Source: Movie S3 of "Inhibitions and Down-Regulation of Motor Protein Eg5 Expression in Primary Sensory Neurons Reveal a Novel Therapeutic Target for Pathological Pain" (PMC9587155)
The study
The authors ask what Eg5, a kinesin best known from the mitotic spindle, does in mature rat dorsal root ganglion (DRG) neurons and in pain. They use the Eg5 inhibitor monastrol, an Eg5 shRNA virus and YS-49, an activator of PI3K/Akt signalling.

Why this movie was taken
It is one of three photobleaching movies (S3 to S5) of cultured DRG neurons given vehicle, monastrol, or monastrol with YS-49. The file carries no treatment label; from the order it is probably the vehicle control, but this is not certain. Green is FM1-43 (5 µM, 90 s), a dye that loads the membrane. The red box marked 2 is presumably the measured region; the methods give regions of 15 × 15 µm covering about a quarter of a neuron's membrane. The stated protocol is six images 2 s apart, one 20 s bleach at 405 nm, then 43 images 1.6 s apart, which matches the 50 frames. No clock or scale bar is visible.

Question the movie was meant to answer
How does membrane dye fluorescence in the bleached region behave over time after bleaching, for comparison between treatments?

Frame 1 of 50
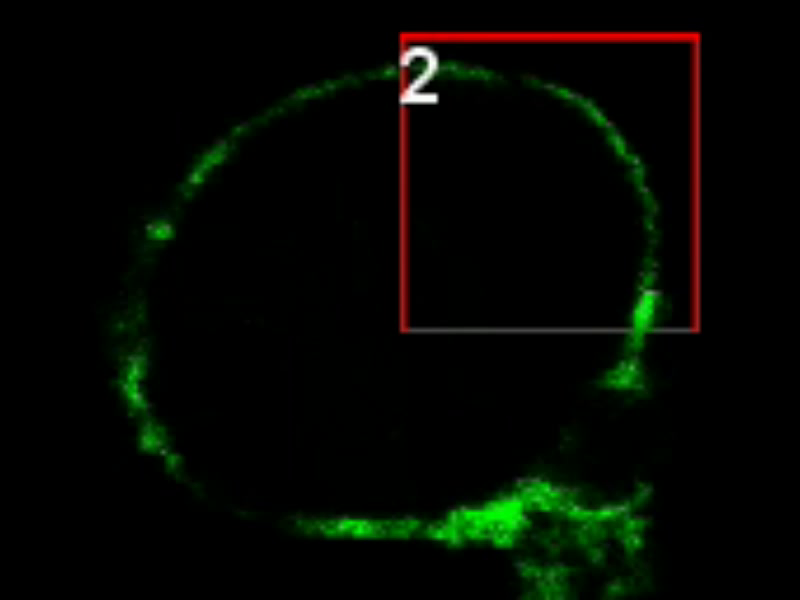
A cultured rat DRG neuron is at its pre-bleach baseline, with FM1-43 mostly confined to its surface. FM1-43 is amphipathic: it sits in the outer leaflet, fluoresces strongly in lipid, and normally enters by endocytosis or, in sensory neurons, through some cation channels. The soma shows a thin labelled rim around a dark interior, so little internalised dye is detectable in this optical section. If the box is 15 µm wide, the soma is about 26 µm across, a small-to-medium DRG neuron.

The rim is uneven. Thicker patches and a bright, irregular mass along one side probably reflect folded membrane, a neurite base or attached satellite glia; the faint gap nearby may be membrane leaving the focal plane. The region to be bleached holds mostly thin, smooth rim, with a brighter patch at one edge.

Bleaching will destroy dye there, leaving the lipid in place. Fluorescence could then return by lateral diffusion from neighbouring membrane, by binding of any dye left in the medium, or by fusion of dye-carrying vesicles. Eg5, a microtubule-crosslinking motor, might influence membrane supply, and PI3K/Akt signalling might too, hence the comparison between treatments. Recovery alone would not separate these routes.

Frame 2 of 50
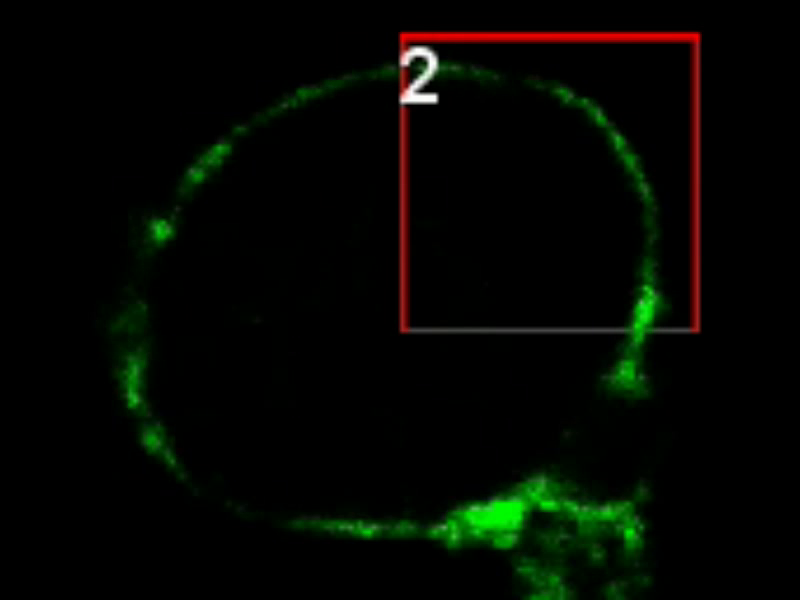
The neuron is still at its pre-bleach baseline, but its FM1-43 signal is already slightly lower after this interval, about 2 s by the stated protocol. The whole cell loses roughly 7%, most visibly along the thin rim leading to the bright mass, which drops by more than a third; the measured region dips about as much as the cell overall. Imaging light destroying dye and loosely bound dye leaving the membrane are both plausible, and a small focus change could explain the local drop. FM1-43 still outlines the same contour, with the same patches and faint gap, and the soma interior stays dark, so any endocytic or channel-mediated entry is too small to detect. The bright mass looks slightly more compact, but one pair of frames cannot separate membrane movement from noise.

A nearly steady rim does not mean still molecules. In other cells, lipid-like dyes diffuse at about 1 µm²/s in the plasma membrane (PMC5579168), so they cover a few micrometres in 2 s, but while dye is evenly exchanged this motion is invisible. Bleaching will expose it by creating a difference between the measured region and its neighbours.

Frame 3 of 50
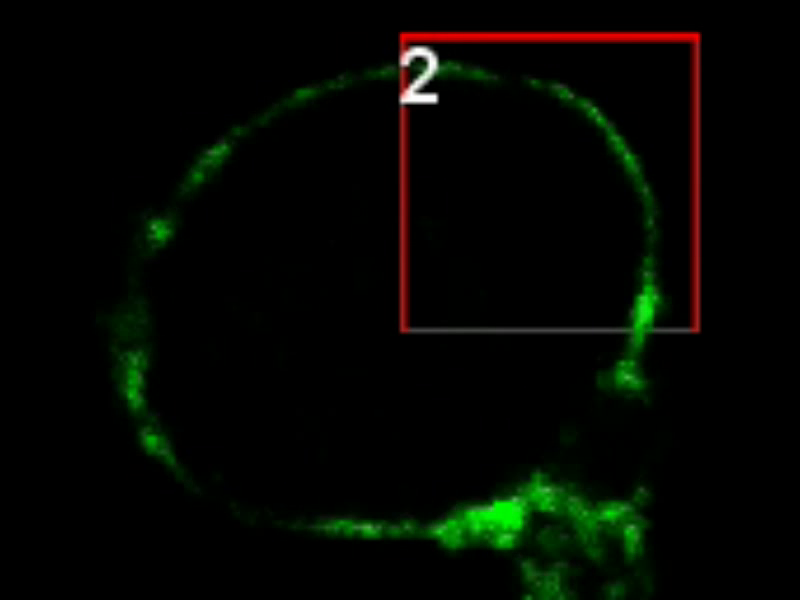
The neuron remains at its pre-bleach baseline, with no clear change in its surface labelling over this interval. FM1-43 outlines the same rim, and the soma interior stays dark. The bright mass beside the soma looks slightly broader again, so the compaction I noted in frame 2 was probably flicker, not membrane movement.

What persists is more informative. The gap between the measured region and that mass has now lasted three frames, and the rim beside it still ends in the same flared patch, so this is probably stable local geometry, such as membrane tilting out of the optical section or a neurite leaving the soma. The plasma membrane must be continuous in three dimensions, so the gap need not block diffusion. After bleaching, dye could reach the region from membrane above and below this plane as well as along the visible rim.

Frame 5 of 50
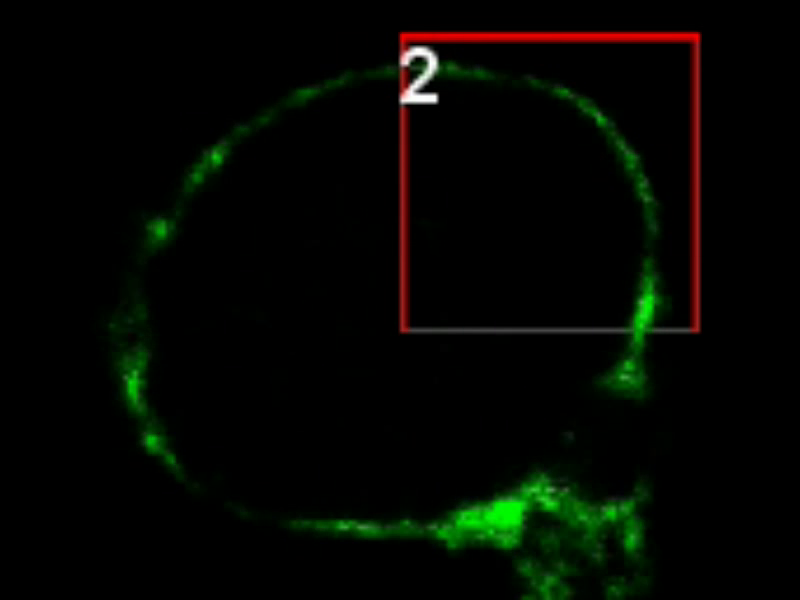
The neuron is still at its pre-bleach baseline, but its FM1-43 signal is slipping slowly across the cell over these roughly 4 s by the stated protocol. The whole cell is now about 12% below the first frame, and the thin rim in the measured region about 10% lower, so imaging light is probably depleting the dye, or some dye is leaving the membrane. The loss is gradual, so a sudden deep drop confined mostly to the region could still be credited to the bleach, but later recovery will have to be read against this background decline. The flared end of the rim looks a little more triangular, close to flicker, so I would not call it membrane remodelling.

One faint spot in the gap stays in nearly the same place across these frames, roughly between the flare and the bright mass. It is probably a glimpse of membrane slanting through the optical section, which would fit a continuous surface there, though a dye-carrying endosome just inside the soma is also possible. It neither travels nor clearly brightens, so it gives no evidence of ongoing uptake or transport.

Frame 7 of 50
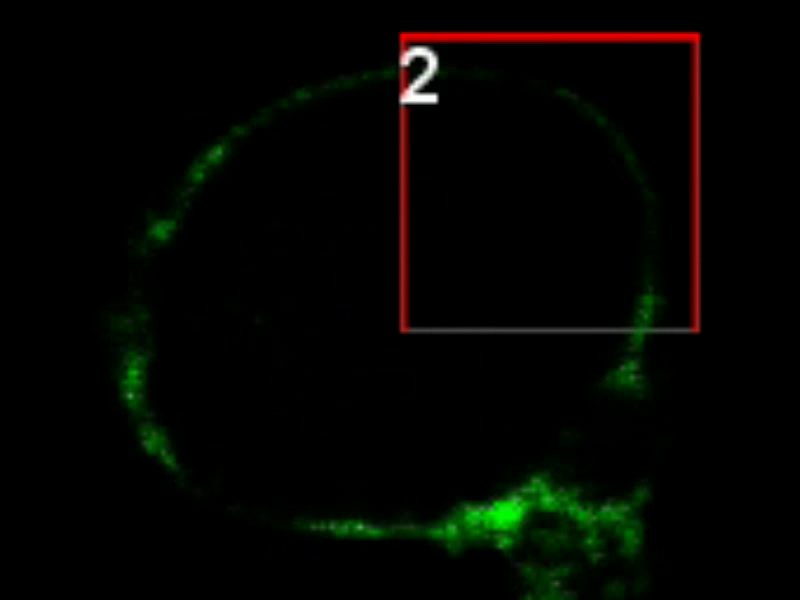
The neuron has now lost most of the fluorescent FM1-43 in the measured region. Its thin rim there stayed bright through frame 6, near 90% of baseline, and falls to about 20% in frame 7, as expected if the 20 s bleach fell between them. The rim remains traceable along the same contour, so the dye was destroyed without visible disruption of the membrane. Some signal survives, most clearly in the thicker patch at the region's lower edge, through incomplete bleaching, dye returning during the bleach, or both.

The dimming does not stop at the boundary. The flare just outside loses nearly half its signal and the adjoining upper rim about a third, which exchange of intact for bleached dye during the 20 s could produce, as could stray bleaching light. The opposite rim and the bright mass also lose nearly a fifth. Membrane more than 10 µm away is at or beyond the reach of diffusion near 1 µm²/s in that time, so stray light or continued dye loss probably adds to it. Recovery should be judged against this reduced pool. The spot in the gap is about as faint as just before the bleach, so it carries no separate message.

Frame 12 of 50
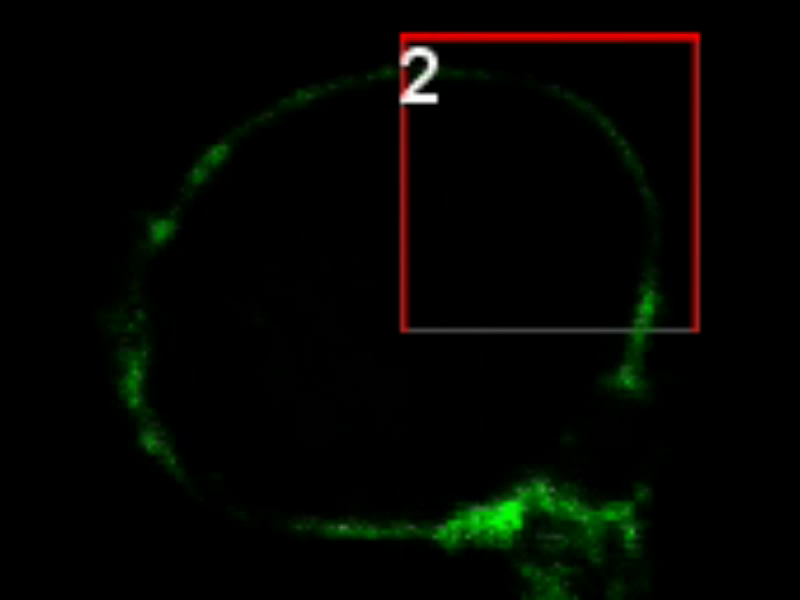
The neuron is beginning to regain FM1-43 fluorescence in the bleached membrane, though only partly, over about 8 s by the stated protocol. The thin rim there, faint and broken in frame 7, becomes a more continuous line by frame 12, rising from about 20% to just over 30% of baseline, and the thicker patch at the region's lower edge strengthens too, from just under 30% to about 45%. The distant rim does not brighten in step, so a focus change or general gain is a poor explanation.

The return is spread along the arc, with similar gains at its top, shoulder and lower part and no clear front advancing from its ends. Intact dye probably diffuses in from membrane outside this plane as well as along the rim, though the bleaching beam may also have depleted membrane above and below. Residual dye binding from the medium could look equally diffuse. No bright puncta approach the rim, but small vesicles could go undetected.

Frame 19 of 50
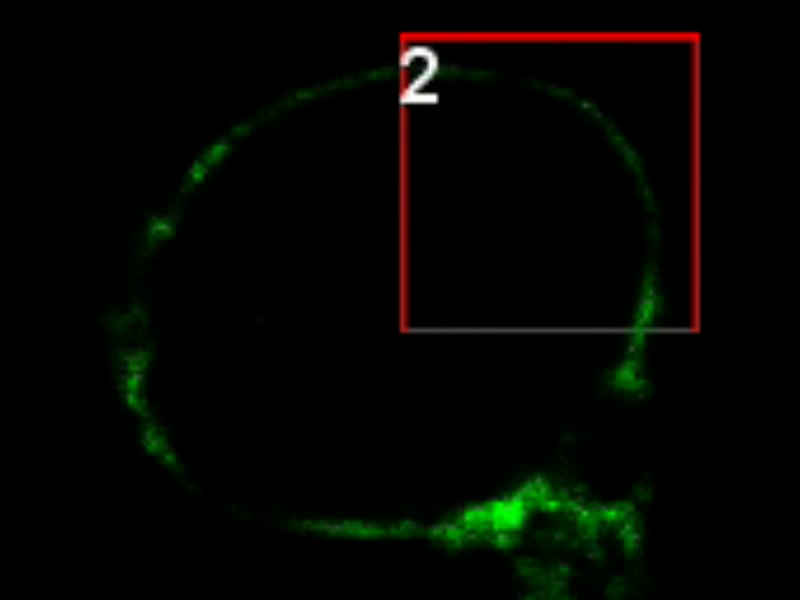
The neuron's bleached membrane goes on regaining FM1-43 fluorescence, by a smaller step over these roughly 11 s. By frame 19 the thin rim in the measured region is slightly stronger and more continuous, at nearly 40% of baseline. The thicker patch at the lower edge shows no clear net gain, the adjoining upper rim holds level at about 70% of its own baseline, and distant patches stay level or fade slightly, so a general brightness increase still does not explain the change.

This pace is compatible with lateral diffusion. Lipid-like dyes move at about 1 µm²/s in other cells' plasma membranes (PMC5579168), and at that mobility refilling a region roughly 15 µm wide should take tens of seconds, longer if membrane above and below was also bleached. Slow recovery therefore does not by itself require vesicle delivery. A bright speck on the bleached arc in frame 19 is within flicker and is not evidence of fusion. The soma interior stays dark, so no internal dye store supplying the surface is detectable, although small or dim vesicles could be missed.

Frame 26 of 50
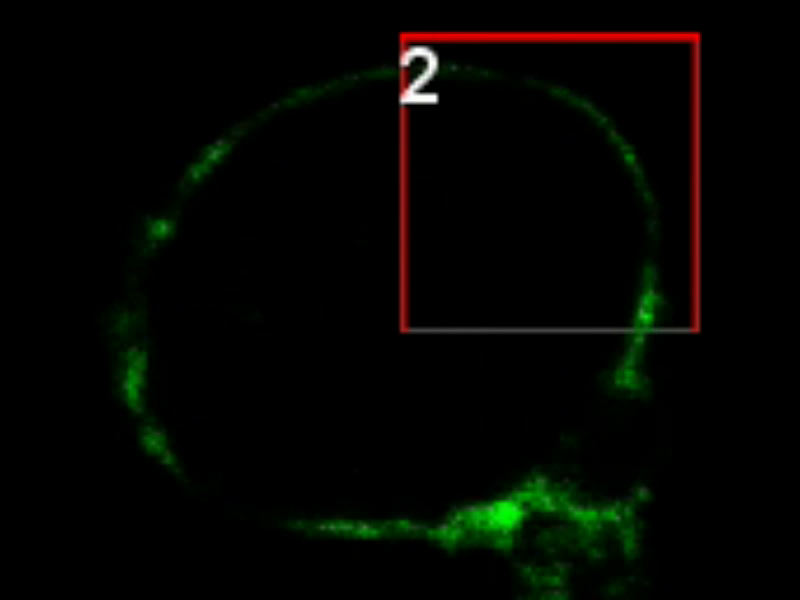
The neuron's bleached membrane keeps regaining FM1-43 over these roughly 11 s, at a pace similar to the previous interval and about half that of the first seconds after the bleach. The thin rim in the measured region climbs from nearly 40% to about 45% of its baseline by frame 26, mainly along its outer shoulder while its top stays faint, and the thicker patch at the lower edge gains as well, from a little under half to more than half. The speck seen on the arc at frame 19 does not persist and others appear elsewhere, which supports reading it as flicker and not vesicle fusion.

The gain is local: the adjoining upper rim is level, and the opposite rim and bright mass are level or slightly dimmer. That fits intact dye moving into the bleached stretch from membrane that still holds more of it, including membrane above and below this plane. A slower return than at first is expected as intact and bleached dye mix and the gradient shrinks, and continued dye loss probably hides part of the gain. The soma interior remains dark, so there is still no detectable net uptake.

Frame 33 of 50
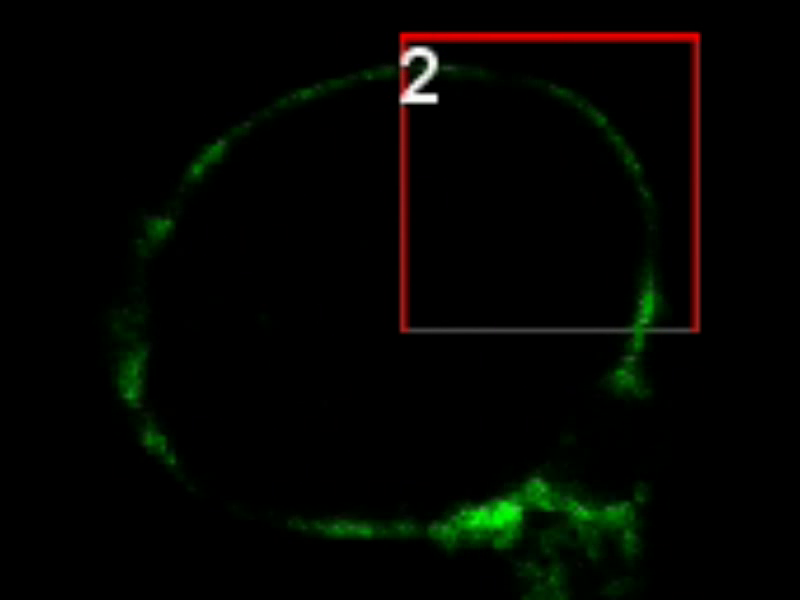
The neuron shows no clear further FM1-43 recovery in the thin bleached rim over these roughly 11 s, which holds at about 45% of baseline, and the lower-edge patch and flare change no more than flicker. Meanwhile the opposite rim and the bright mass dim a little further, by several percent of their baseline. The arc therefore holds its level while these other stretches lose signal, which suggests that dye is probably still arriving and offsetting local loss. Imaging light, dye leaving the membrane or slow focus drift could cause the decline elsewhere.

This standstill does not show that dye exchange has finished. Local gradients shrink within tens of seconds, but evening out dye over a whole soma about 26 µm across would take about 1 to 2 min at roughly 1 µm²/s, and only about 40 s have passed since the first post-bleach image. The thick patches were already brighter than the thin arc at baseline, probably because they hold more membrane, so each stretch should be judged against its own starting level. The soma interior stays dark, giving no evidence of net uptake or vesicle supply.

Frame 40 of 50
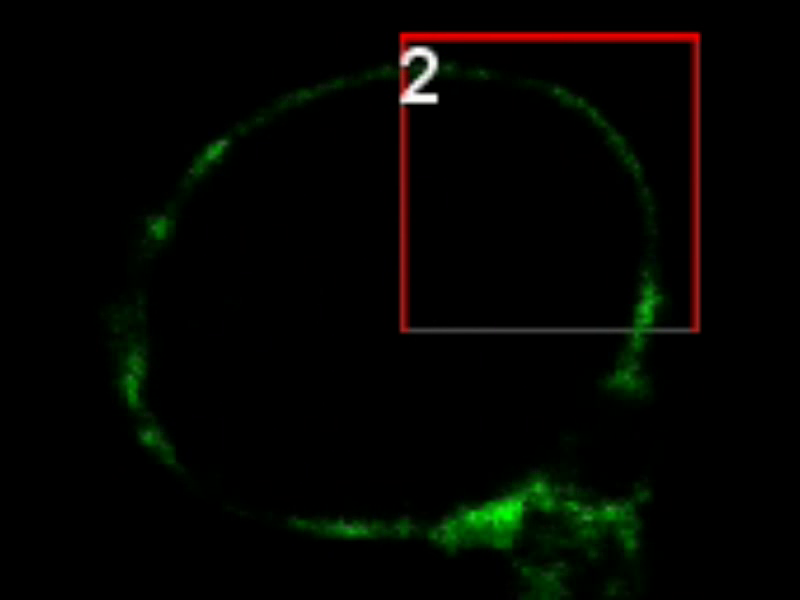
The neuron's FM1-43 recovery remains at a near-standstill over these roughly 11 s, now about 53 s after the first post-bleach image. The bleached arc stays at about 45% of its baseline, with a faint top and a lower-edge patch that only fluctuates.

The thin arc and the adjoining upper rim outside the region now look similarly dim, but they did not start equal: the arc was about half again as bright before the bleach, and the adjoining rim still keeps roughly three quarters of its own signal. If that starting difference reflects how much membrane lies in the section, the arc still holds a smaller share of intact dye than its neighbour, so dye should still flow in. Net gain may be absent because loss offsets it; the bright mass continues to fade slowly. Some dye in the arc may also exchange poorly, so incomplete recovery does not by itself show a failed membrane supply.

The soma keeps its contour and dark interior, so neither membrane retraction nor net dye uptake is detectable. The spot in the gap is fainter but does not travel.

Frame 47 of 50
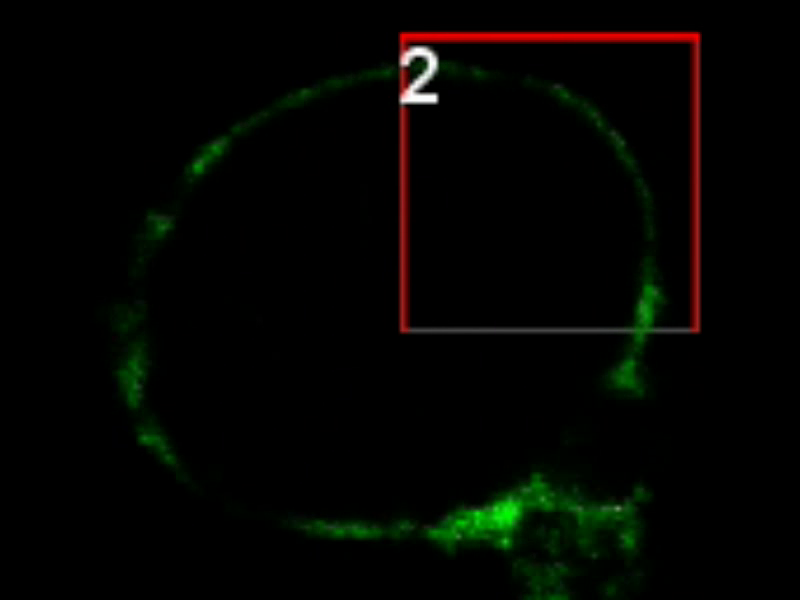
The neuron's bleached membrane shows no further net FM1-43 recovery over these roughly 11 s, and about 64 s after the first post-bleach image it is still well below baseline. The thin arc, the lower-edge patch and the flare vary only within flicker, so gain and loss of fluorescent dye there are now nearly balanced on this timescale. The spot in the gap comes and goes in the same place, which suits membrane grazing the optical section better than a travelling endosome.

Eg5 is a slow motor, moving at roughly 20 to 50 nm/s in purified systems, or about 1 to 3 µm in this minute. Dye spreading laterally would outpace it, so any Eg5 effect on recovery would probably be indirect, through microtubule organisation or membrane supply. Because the lower-edge patch outshines the thin arc, it would weigh heavily in a region average, a caution when comparing treatments.

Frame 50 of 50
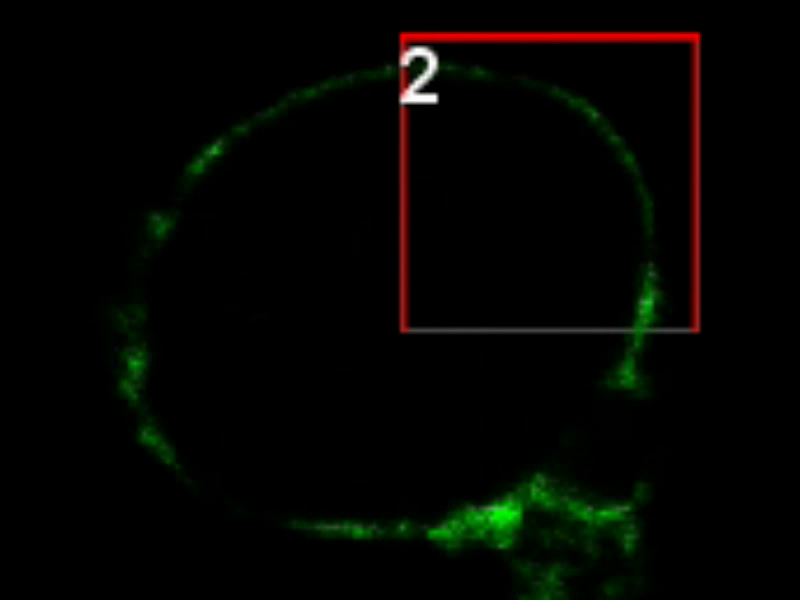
The neuron ends the recording with its bleached membrane only partly recovered, and its FM1-43 signal shows no clear change over these last 5 s or so, about 69 s after the first post-bleach image by the stated protocol. The arc is continuous but still thin and dim, at a little under half its baseline. The thin extension of the bright mass beside the soma looks a little more defined by the end, but such changes have come and gone before, so I would not call it membrane movement.

Overall, nearly all of the net return came in the first 30 s, followed by a plateau while the soma kept its contour and dark interior. Over the same time the opposite rim slid from nearly 80% to less than 60% of its baseline, so the plateau is probably a balance of dye arriving and dye being lost, not the end of exchange. Lateral mixing with a partly depleted membrane pool is probably enough to explain the return, although residual dye binding or undetected vesicle fusion could contribute. This neuron alone therefore gives a dye-recovery curve, not a direct measure of membrane delivery; a role for Eg5 must come from comparing treatments, corrected for imaging loss and depletion outside the region.

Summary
A cultured DRG neuron carries FM1-43 in its surface membrane, where the dye probably diffuses laterally while the interior shows no detectable label. Times follow the stated protocol. Over frames 1 to 6, about 10 s, the contour was stable but the signal fell gradually, by about 15% across the cell. The 20 s bleach then cut the thin measured arc to about 20% of its baseline by frame 7, leaving its contour intact; the flare lost nearly half its signal, the adjoining rim about a third and distant membrane nearly a fifth. The arc rose to just over 30% by frame 12 (about 8 s later), nearly 40% by frame 19 (about 19 s) and about 45% by frame 26 (about 30 s), then stayed near that level through frame 50 (about 69 s).

The opposite rim meanwhile fell from nearly 80% to less than 60% of its baseline and the bright mass also faded, while the adjoining upper rim did not. The plateau is therefore probably a balance between arriving dye and imaging or wash-off loss, with gradients shrinking as dye mixes; slow focus drift may add to the differences. Residual dye binding or undetected vesicle fusion could contribute. The soma showed no clear retraction, dye uptake or vesicle traffic.

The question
Answered for this cell, not for the treatments. Frames 1 to 6 give the baseline, frame 7 the loss, frames 7 to 26 the return, and frames 26 to 50 the plateau. Across the whole region, signal falls to about 25% of baseline and returns to about 50%, with a time constant near 13 s; about 35% of the lost signal comes back, without correction for loss elsewhere. Weak signal is clipped to black in these frames, so the true bleach depth may be smaller. If the bleach itself occupies one of the 50 frames, the first value and times could shift slightly. In the next movie of the series, also without a treatment label, only about 14% of the lost signal returns; the third cell drifts and changes focus too much to compare. Single neurons cannot show an effect of monastrol or YS-49; that needs replicate curves, corrected for imaging loss.

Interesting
First, membrane outside the region dimmed with the bleach. Dye exchange during the 20 s exposure is likely close to the region, but diffusion alone would hardly deplete membrane more than 10 µm away, so stray light or dye loss probably adds to it. Bleaching a fixed cell, or varying bleach duration, would help separate them; an unbleached cell imaged on the same schedule would give the background loss.

Second, thick patches and the bright mass beside the soma kept their positions for the whole recording. They could be folded membrane, a neurite base or satellite glia; I am confident of their persistence, not their identity. Staining for a satellite-glial marker such as glutamine synthetase, with z-stacks or electron microscopy, would identify them. Glial membrane would not exchange dye laterally with the neuron.

Third, the soma stayed dark, although mechanical stimulation loads FM1-43 into DRG neurons through ion channels (PMC1779769). Little channel entry in this unstimulated cell is plausible, but the clipped display would hide dim dye. Longer imaging at higher sensitivity, with capsaicin or mechanical stimulation as a positive control, would test this.

